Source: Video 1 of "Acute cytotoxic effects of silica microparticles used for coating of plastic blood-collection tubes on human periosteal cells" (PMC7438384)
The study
The authors take silica microparticles off the inner wall of silica-coated plastic blood-collection tubes, which some clinicians use to prepare platelet-rich fibrin, add them to cultured human periosteal cells (expanded from periosteum of the lower jaw of healthy donors), and examine how the cells respond.

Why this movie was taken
It is the untreated control, cells cultured without silica microparticles, to be compared with a companion movie of cells given particles from one tube brand (Neotube). The cells are in a 35 mm dish with culture medium, in a stage chamber with controlled temperature, humidity and 5% CO2 on an inverted microscope. Single-panel, monochrome phase-contrast images; no fluorescent marker or stain is described for the recording. One image every 10 min for 24 h (145 frames). No clock or scale bar is visible in the frames supplied, and the scale is not stated. The caption wording is awkward, but the file is labelled as the control.

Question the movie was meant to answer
How do periosteal cells behave over 24 h in culture without silica microparticles, in movement, shape and number?

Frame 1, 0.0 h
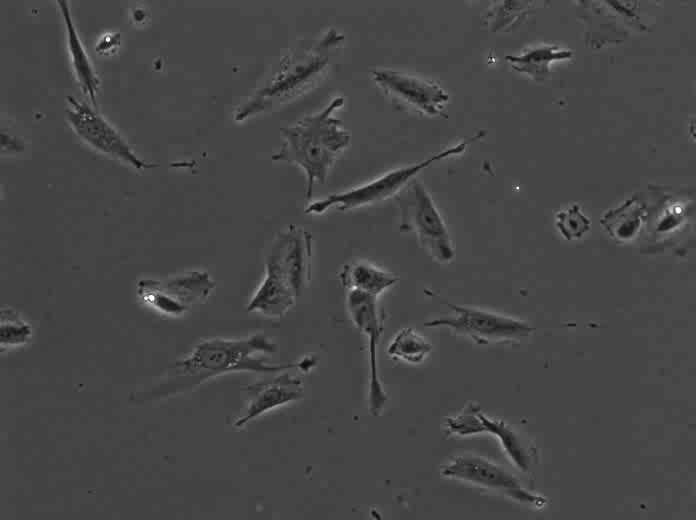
Periosteal cells line bone as a reservoir of fibroblast-like and bone-forming progenitor cells, and these have been expanded from human jaw periosteum onto a dish. Cells of this type normally crawl by pushing out actin-driven lamellipodia, gripping the substrate through integrin adhesions, and pulling in the rear with myosin. They round up to divide, then flatten again. Silica particles could disturb any of these steps by sticking to the cells or being taken up, so this untreated culture sets the baseline for movement, shape and number.

At the start the population is attached, spread and sparse: some two dozen cells, most with open substrate around them, so there is room to migrate and proliferate. Many are bipolar spindles, while others are broad and polygonal with ruffled or spiky margins, a mix that probably reflects different stages of polarization and crawling. Several cells draw out long, thin processes, and broken thin strands lie in line with two of them, probably retraction fibres or tail fragments left by earlier movement. No cell shows the large, bright, rounded form expected in mitosis. The few small, very bright spheres on or beside cells could be vacuoles, blebs or debris; since no silica was added, they cannot be assumed to be particles.

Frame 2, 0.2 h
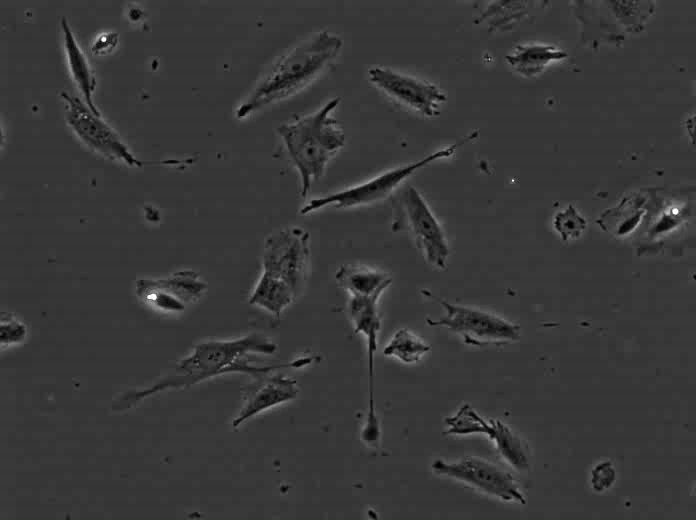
The periosteal cells are remodelling their ends faster than they move their bodies, as expected when actin-driven protrusion and myosin-driven retraction act at separate poles. The forked body near the centre, probably two overlapping cells, stretches its long process into open substrate while the rest stays put. The process thins and keeps a small swollen tip, probably anchored by new adhesions. The lower-left branched cell also extends its faint outer lobe.

Elsewhere the rear ends give way: the lowest spindle cell withdraws its tail while its opposite end advances slightly. The cell beside the broken strands also shortens toward its body and leaves a strand in its path, which supports the retraction-fibre reading. The broad polygonal cell loses a side spike, and its margin smooths.

No cell rounds up or divides. A small ragged cell-like body now lies on formerly empty substrate near the lower right; it probably settled from the medium, so it should not be counted as proliferation.

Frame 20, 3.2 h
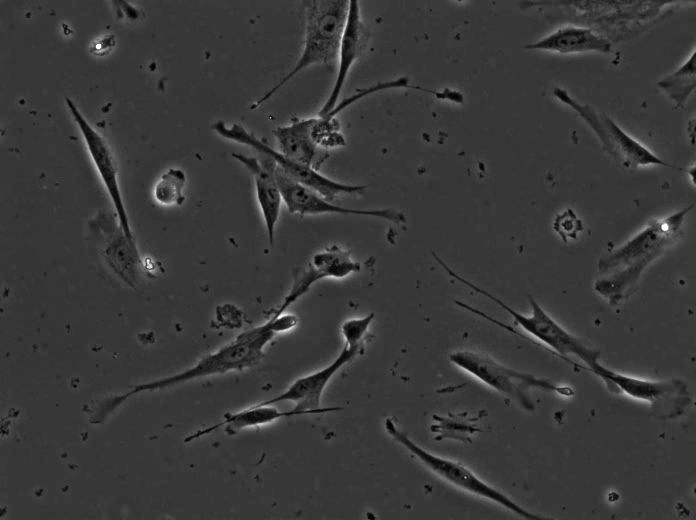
The periosteal cells have shifted from reshaping their ends to whole-body migration, and one of them divides. Near the centre a cell becomes a bright sphere by 2.0 h, as cells do when they release adhesions and stiffen their cortex for mitosis. By 2.5 h two small bodies lie in its place, and by 3.2 h the likely daughters have moved apart and are still compact, one against the branched cell and one by the spindle below. Rounding and splitting take about 40 min.

Many cells have become longer bipolar spindles with thin tails, consistent with front–rear polarization and strong rear adhesion. Several slide along or across each other, and a group of three gathers in the upper middle. They tolerate contact rather than scattering.

The overlapping central cells come apart by about 1.2 h, but their long process is not simply withdrawn: its outer part breaks off by 0.8 h as a free piece, so the distal adhesion outlasted the link to the body. Lower in the field a cell crawls away by 1.8 h from a ragged patch without a visible nucleus, which stays behind. Bright spheres persist on some cells, so they are not signs of mitosis.

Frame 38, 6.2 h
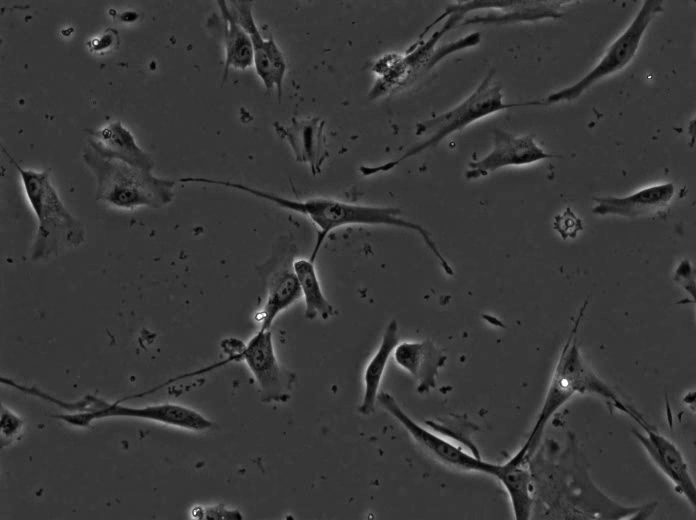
The periosteal cells keep migrating individually, and their contacts prove temporary, as expected of mesenchymal cells with weak, quickly remodelled junctions. The gathering in the upper middle breaks up between 4.7 and 5.7 h: two cells leave together, another crosses the long bipolar spindle, and the spindle stays. A cell retreating toward the upper edge leaves its tail fixed in a ragged patch of lamella with no visible nucleus. The tail lets go by 5.5 h, and the patch is isolated by 5.8 h, probably as a cast-off fragment.

Neighbours also act as tracks. The likely daughter beside the branched cell slides along that cell's process and away by about 5 h. The branched cell reaches the central spindle with a fan-shaped lamella, then brings its body forward and leaves a long, thin tail. This suggests that actomyosin moves the body before rear adhesions let go.

No clear division occurs. The close pair below centre at 5.7 h is two separate cells meeting, and a very flat, broad cell spreads in from the lower edge, so crossings of the field edge alter the count without proliferation. Two bright spheres travel with migrating cells for hours, so they are probably attached or internal rather than loose debris.

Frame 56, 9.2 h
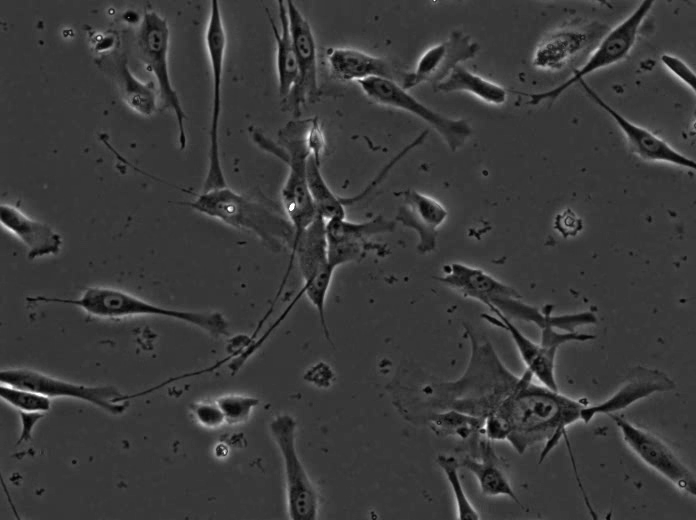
A second periosteal cell divides while the others keep migrating. By 6.7 h one cell has peeled away from the branched cell's process; it crawls off as a spindle, shortens by 8.2 h, is a bright oval by 8.5 h, and by 9.0 h two touching, compact bodies occupy its place. As in the first division, rounding and splitting take less than an hour, probably as adhesions loosen and the cortex tightens.

Rounding alone is not division: the ragged patch above centre pulls in abruptly to a bright sphere at 6.5–6.7 h, yet stays one small body through 9.2 h. With no visible nucleus, it is probably a cell fragment that contracted when its adhesions yielded; in other cells, partial loss of adhesion is enough to drive actomyosin rounding outside mitosis (PMC10165398).

The central spindle abandons its long process and travels toward the very flat cell, which has spread broadly at lower right. Other cells converge where it had been, forming an overlapping cluster. The sphere-bearing cell joins with its tail still anchored far behind, suggesting slow rear release. More cells enter along the upper edge, so the higher count reflects immigration as well as division.

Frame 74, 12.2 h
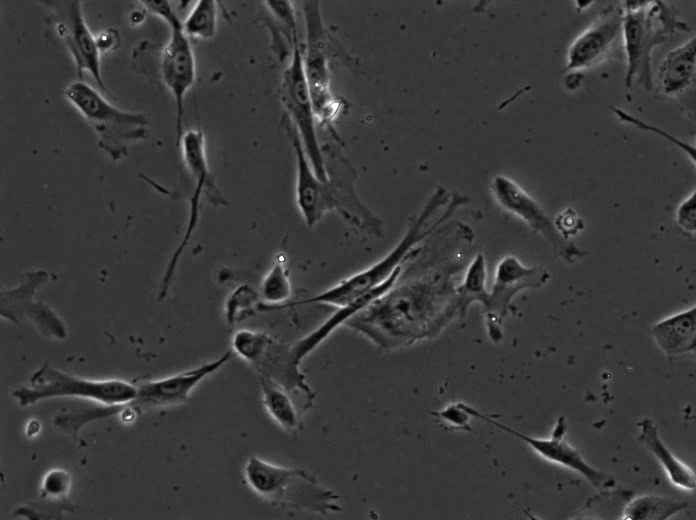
The periosteal cells take apart one crowded contact and form another, again without lasting adhesion. The central cluster loosens from about 9.7 h, and its members leave as single spindles, some downward, while the sphere-bearing cell crawls up to the bright ragged body. A long side process there thickens, then disappears by 11.2 h, as expected when tension pulls in an anchored arm. The ragged body is still undivided, as expected of a fragment without a nucleus.

The very flat cell also migrates. It pushes a broad lamella toward the centre by 9.7 h, and its nucleus follows over the next hours, so wide spreading does not prevent movement. By 12.2 h two elongated cells lie along its edge.

The second division's daughters elongate by 9.7 h, showing rapid re-adhesion. The bright, compact pair right of centre at 11.2 h is not a third division: two separate cells crawl in from the upper and right sides from about 10.3 h, shorten as they meet, then spread by 12.2 h. Brief contraction of migrating cells can therefore resemble new daughters.

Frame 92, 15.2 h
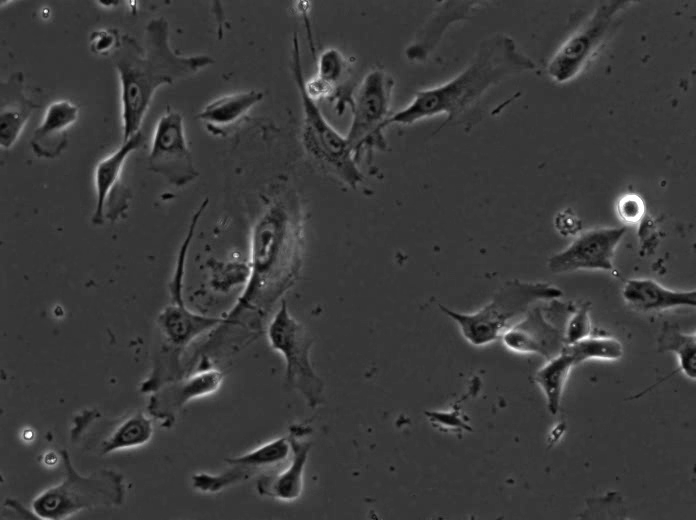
The periosteal cells again dismantle one group and form another, and one cell probably enters mitosis. The very flat cell and its two partners separate: by 13.2 h the three are strung in a line, and the upper spindle then slides off while the lower one moves away. The flat cell narrows to a long-tailed, polarized shape by 13.7 h, then re-spreads at its front and moves on. Broad spreading is therefore a reversible state, probably set by the balance of protrusion and contractility.

On the right, cells arriving from both sides form a new overlapping cluster by 15.2 h, so the crowding comes from migration.

Nearby, a bright sphere appears between 14.5 and 14.7 h where two spread cells had overlapped. This fits mitotic rounding, but it is still single at 15.2 h, so detachment or death remains possible.

Cells also shed pieces. On the left a tail drawn thin between two cells breaks free by 13.7 h and then lengthens, perhaps pulled by a passing cell. The lower-right spindle leaves its side stub behind by 12.8 h. The small ragged body beside its path never spreads and shows no nucleus, so it is probably residue of a departed cell.

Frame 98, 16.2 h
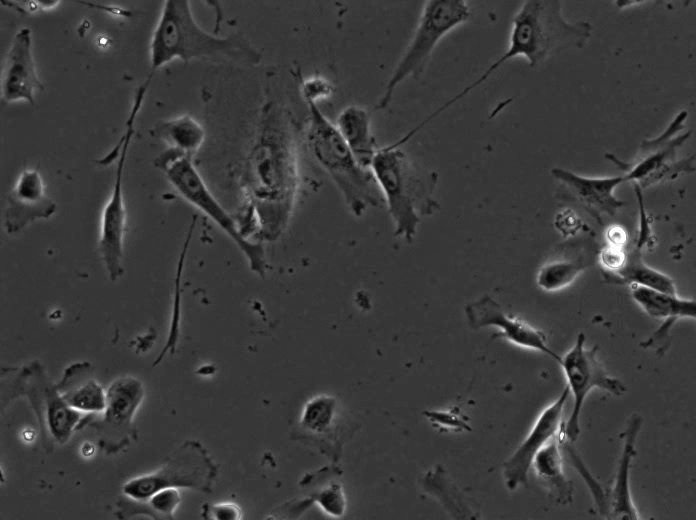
The periosteal cells complete two divisions on the right. The bright sphere of 14.7–15.2 h splits into two bodies by 15.3 h, which settles the earlier doubt: it was mitotic. The likely daughters already extend ragged processes by 15.7 h and are spread and branched by 16.2 h, so adhesion returns quickly. The polygonal neighbour retracts by 15.3 h, is spherical by 15.5 h, and separates into two bright bodies by 16.2 h. Rounding takes minutes; the spherical phase, probably spindle assembly and chromosome alignment, lasts about 40 min.

Meanwhile the right-hand cluster draws out into a chain joined by narrow contacts, probably because members pull apart before their adhesions release. Tail behaviour differs between cells: the very flat cell withdraws its long tail after 15.7 h, and the upper-right cell stretches one back to the central group. The cell heading lower left slides off the strand shed by another cell at 13.7 h. That strand is now more than twice its earlier length, so a piece without a cell body can stay anchored and extended for hours.

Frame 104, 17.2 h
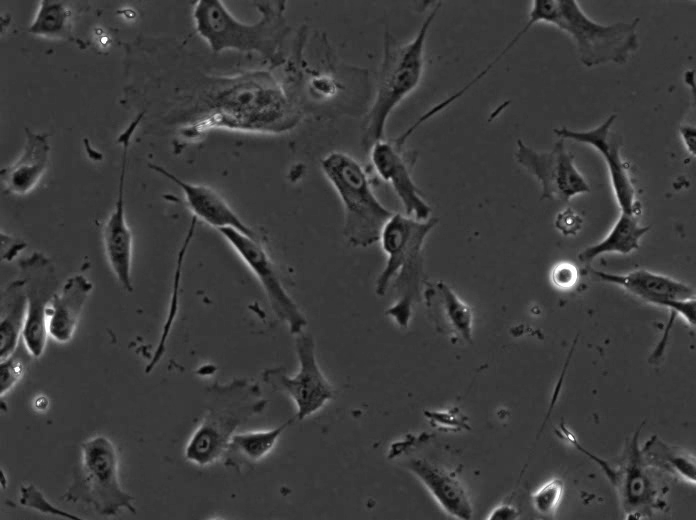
The periosteal cells on the right cycle rapidly between adhesion and rounding. The two bright bodies seen at 16.2 h flatten within ten minutes, dark and spread among their neighbours, which supports the division reading. Beside them, a spread cell withdraws its process, becomes a bright oval by 16.5 h and a sphere by 16.7 h. It is still single at 17.2 h, so this is probably mitotic rounding, with division not yet shown.

Below, the cluster comes apart and shows two fates for a tail. One cell's tail lets go of its neighbour by 16.5 h and is gone by 16.8 h, leaving small bits along its path. Another spindle crawls away while its rear stays anchored, drawing out a fine strand with a swelling, probably trapped cytoplasm. The branched cell contracts to a bright teardrop, which could be retraction or early rounding.

The very flat cell turns and spreads a lamella leftward. Thin lamella now also surrounds the bright ragged body, probably the flat cell's own sheet growing past it, so the body itself need not be spreading.

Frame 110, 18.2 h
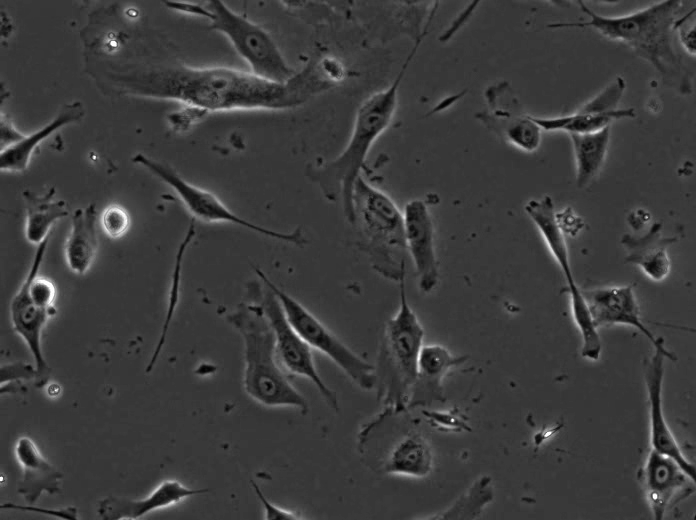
The right-hand sphere completes mitosis, confirming the earlier reading: it is two touching bodies by 17.3 h, and these flatten by 17.7 h. By 18.2 h the likely daughters are elongated in line and joined by a narrow bridge, as expected when they re-adhere and crawl apart before final separation, although a simple cell contact could look the same.

On the left, two more periosteal cells probably enter mitosis. A spindle pulls in its long tail by 17.5 h, shortens to a diamond, and is a bright sphere by 18.2 h, so release of the ends precedes rounding. A clustered neighbour rounds beside a spread cell; both spheres are still single. The bright teardrop left the field by about 17.7 h, so its fate is unknown.

The upper-right cell's tail snaps by 17.3 h, leaving a shrinking fragment, and the fine lower-right strand collapses toward a small bright remnant, suggesting that both were under tension. Three cells below centre now lie side by side.

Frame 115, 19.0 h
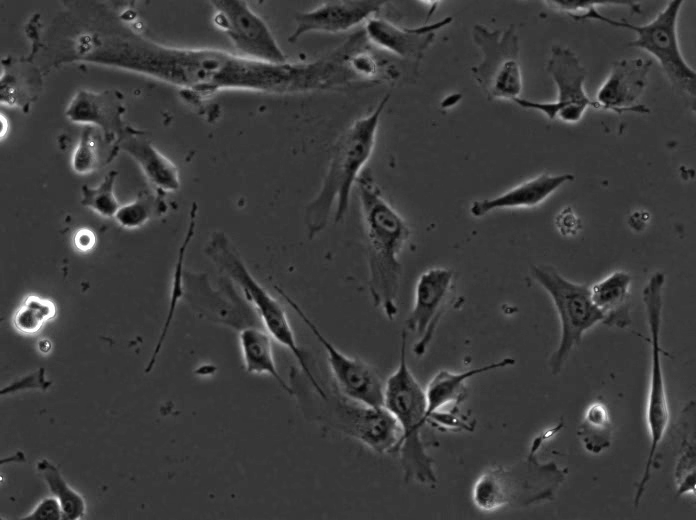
The left-hand periosteal cells confirm one mitosis and show another abrupt rounding. The sphere formed by the retracting spindle splits into two bodies by 18.5 h; the daughters grow ragged lamellae by 18.7–18.8 h and are spread by 19.0 h. Next to it, a spread cell becomes a bright sphere between 18.3 and 18.5 h. It is still single, so mitosis and detachment both remain possible. The other sphere's spread neighbour also pulls in its long process, and by 18.8 h they form a bright, lobed clump; division is likely, but blebbing could look similar.

On the right, the bridge between the likely daughters thins by 18.3 h and has parted by 18.5 h. One becomes a free spindle, while the other crawls away and contracts to a compact, bright body by 19.0 h. So soon after its own division this is unlikely to be another mitosis, and is more likely strong retraction or weakened adhesion.

Below centre, the flat cell slides against its neighbours as the side-by-side trio staggers apart, again through migration.

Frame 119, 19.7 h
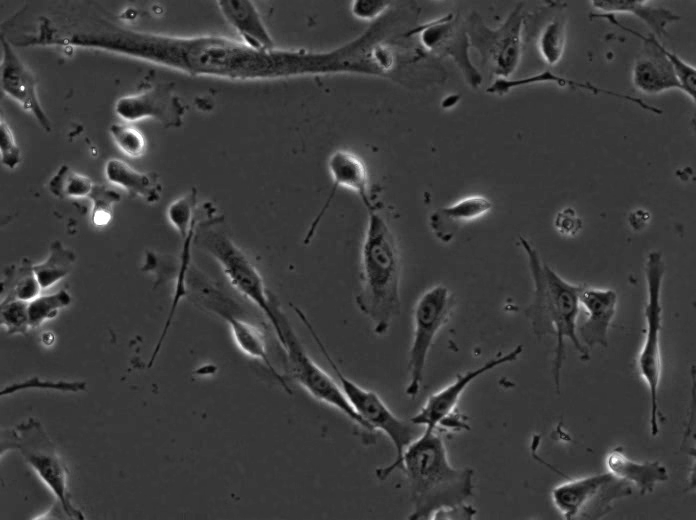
The left-hand clump of periosteal cells was two mitoses running almost side by side, not blebbing: it resolves into four bodies by 19.3 h, and all four have ragged lamellae by 19.7 h. Division therefore adds cells here faster than elsewhere, and re-adhesion again takes only minutes. The isolated sphere, by contrast, stays a single bright body. Small processes appear around it from 19.5 h, so it may be re-attaching, but its division is unproven.

Two touching cells above it, probably recent daughters, draw out a narrow link and part by 19.5 h. One crawls to the thin strand and lies against it, as if using it as a track.

Other cells are releasing adhesions. The upper central spindle rounds from 19.3 h while thin processes still hold the substrate, probably entering mitosis. A cell in the left-hand group also turns bright and oval, and the right-hand spindle shortens; retraction remains possible for both. The compact lower-right cell re-spreads, which supports temporary contraction there.

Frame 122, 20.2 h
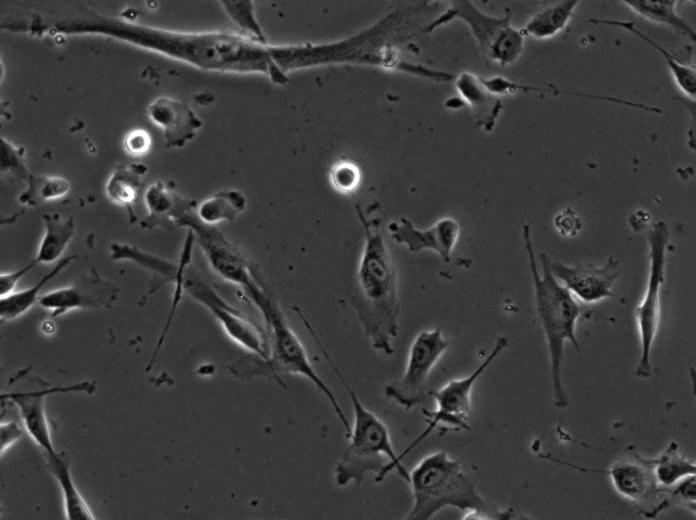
Two periosteal cells are now fully rounded, while others that had contracted spread again. The upper central spindle loses both thin processes by 19.8 h and stays a single bright sphere to 20.2 h. The bright oval on the left also closes into a sphere by 19.8 h. Both sequences fit adhesion release and cortical tightening for mitosis, but neither cell has yet divided.

The very bright body beside the left sphere had small processes; it shifts between its neighbours and spreads lamella around a bright centre by 20.2 h. Re-adhesion is clear. I see no split, but a division with one daughter lying over the other would look the same, so mitosis stays open. The bright oval right of centre becomes a branched crawler, and the right-hand spindle pulls in its lower tail, then re-extends it, so its shortening was retraction.

The lower-left cluster loosens into elongated cells. The cell on the thin strand leaves it within twenty minutes, which weakens the track idea. At the top, a cell crawls from the very long cell toward another strand.

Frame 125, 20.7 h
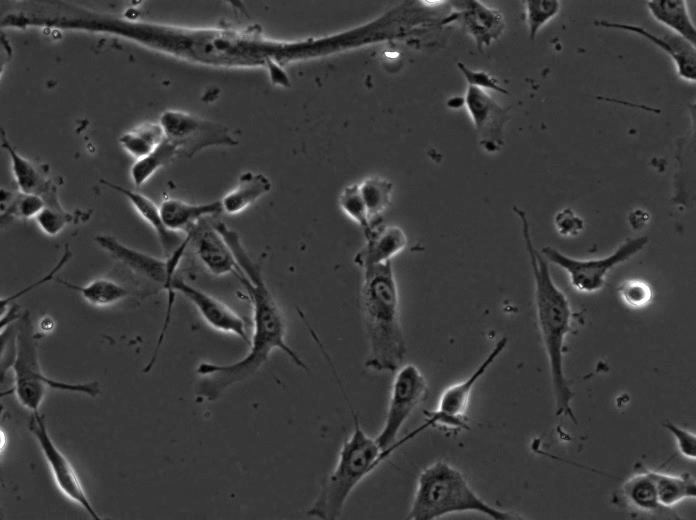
The periosteal cells complete two mitoses on the left and at upper centre. The left sphere is two bright bodies by 20.3 h, and the likely daughters are flattening by 20.5 h. The upper central sphere splits by 20.5 h, and its pair already has ragged lamellae at 20.7 h, again showing re-adhesion within minutes.

Two cells emerge by 20.3 h where the very bright body on the left had been re-spreading, one soon a spindle and the other moving up to the new daughters. Division there is now more likely than simple re-adhesion, although a hidden neighbour could explain the pair.

The right-hand spindle pulls in both ends and becomes a bright sphere by 20.7 h. Its earlier shortening may have led into this probable mitotic rounding, but it has not divided.

At upper right, a long tail snaps by 20.3 h, stranding its outer piece while the cell recoils. Below the left-hand group, an elongated cell builds a thick side arm, probably reorienting its protrusion.

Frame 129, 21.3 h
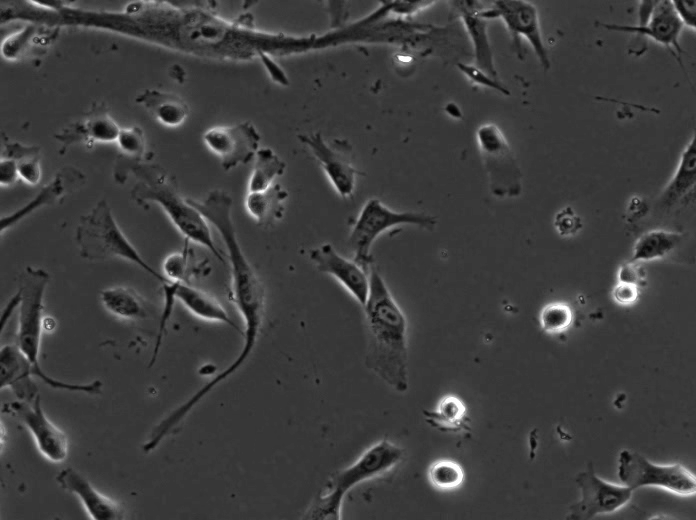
Periosteal cells on the right and below centre are entering mitosis close together, and one of them finishes. The right-hand sphere is two bright bodies by 21.2 h, confirming that its rounding was mitotic. Three more cells let go of the substrate: a spindle below centre becomes a sphere by 20.8 h, sitting over the ragged strand of old cell residue it had been crawling across; the broad cell beneath it rounds between 20.8 and 21.2 h; and the long spindle on the right loses both processes and is spherical by 21.3 h. Rapid adhesion release and cortical tightening probably drive this, but none of the three has split yet.

Recent daughters do the reverse. The upper central pair elongates and separates, while the upper-left group resolves into four spreading cells, probably because two had overlapped; this favours the second division suspected there.

Among the crossing cells, one fans out a broad lamella from a narrow rear, and another contracts into a bright, compact body, its fate open. The multi-armed cell loses its right-hand arm and stretches the opposite end into a long process, consolidating a single axis.

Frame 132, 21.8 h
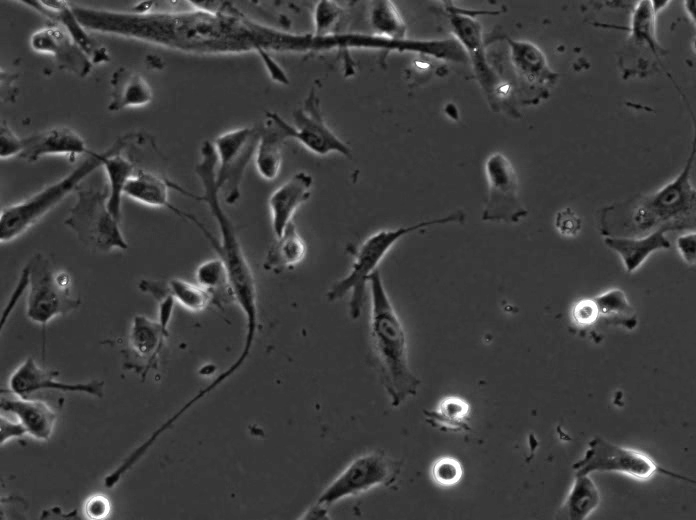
The newly divided periosteal cells on the right re-adhere and part while others remain in mitotic rounding. The two bodies are flat and ragged by 21.5 h, are joined only at a narrow point at 21.7 h, and are separate by 21.8 h; one reaches the larger cell above, the other abuts the neighbouring sphere.

The three spheres of 21.3 h are still single, so none has proven to be mitotic. A faint bar across two of them at single time points could be an aligned chromosome plate. At lower left another spindle shortens by 21.5 h and is spherical by 21.7 h, probably also entering mitosis.

Migrating cells show both outcomes of tail tension. The fan-shaped cell's narrow rear lets go between 21.7 and 21.8 h, whereas the long curved cell lengthens at both ends as its lower process thins, suggesting firm anchorage. The compact cell in the central trio breaks contact and crosses within twenty minutes to a cell that had come up from the left-hand group, so its brightness reflected temporary contraction.

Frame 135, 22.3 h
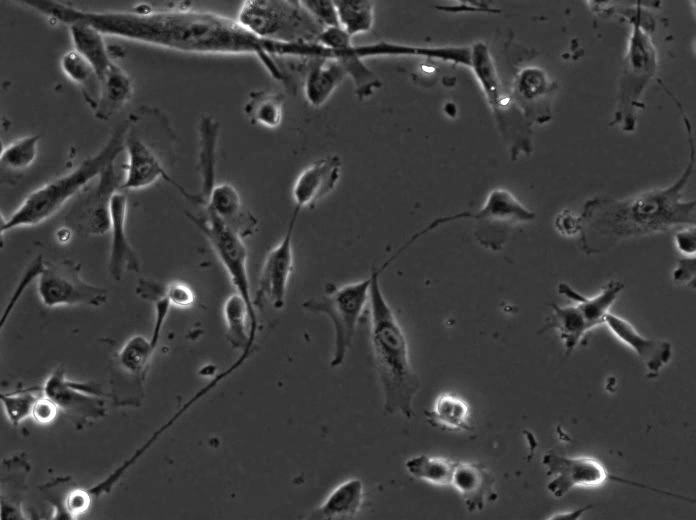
All three periosteal cells held in mitotic rounding divide in the same ten minutes: each is a single sphere at 21.8 h and two bodies by 22.0 h, confirming that they were mitotic. They had rounded at different times, from about 20.8 to 21.3 h, so the shared split is probably coincidence rather than synchrony.

Recovery differs. The lower pair flattens by 22.2 h, and the right-hand pair has ragged, branching arms by 22.3 h. The pair on the ragged strand stays bright and compact, perhaps because its adhesions re-form more slowly there. At lower left, one sphere remains undivided, and a spread neighbour rounds by 22.0 h; its fate is open.

Migrating cells keep stretching their contacts. The central spindle's long process reaches the cell on its upper right by 22.0 h, then its body recoils away while the thinning strand persists, suggesting a firm far anchor. Two touching upper central cells likewise draw out a narrow link.

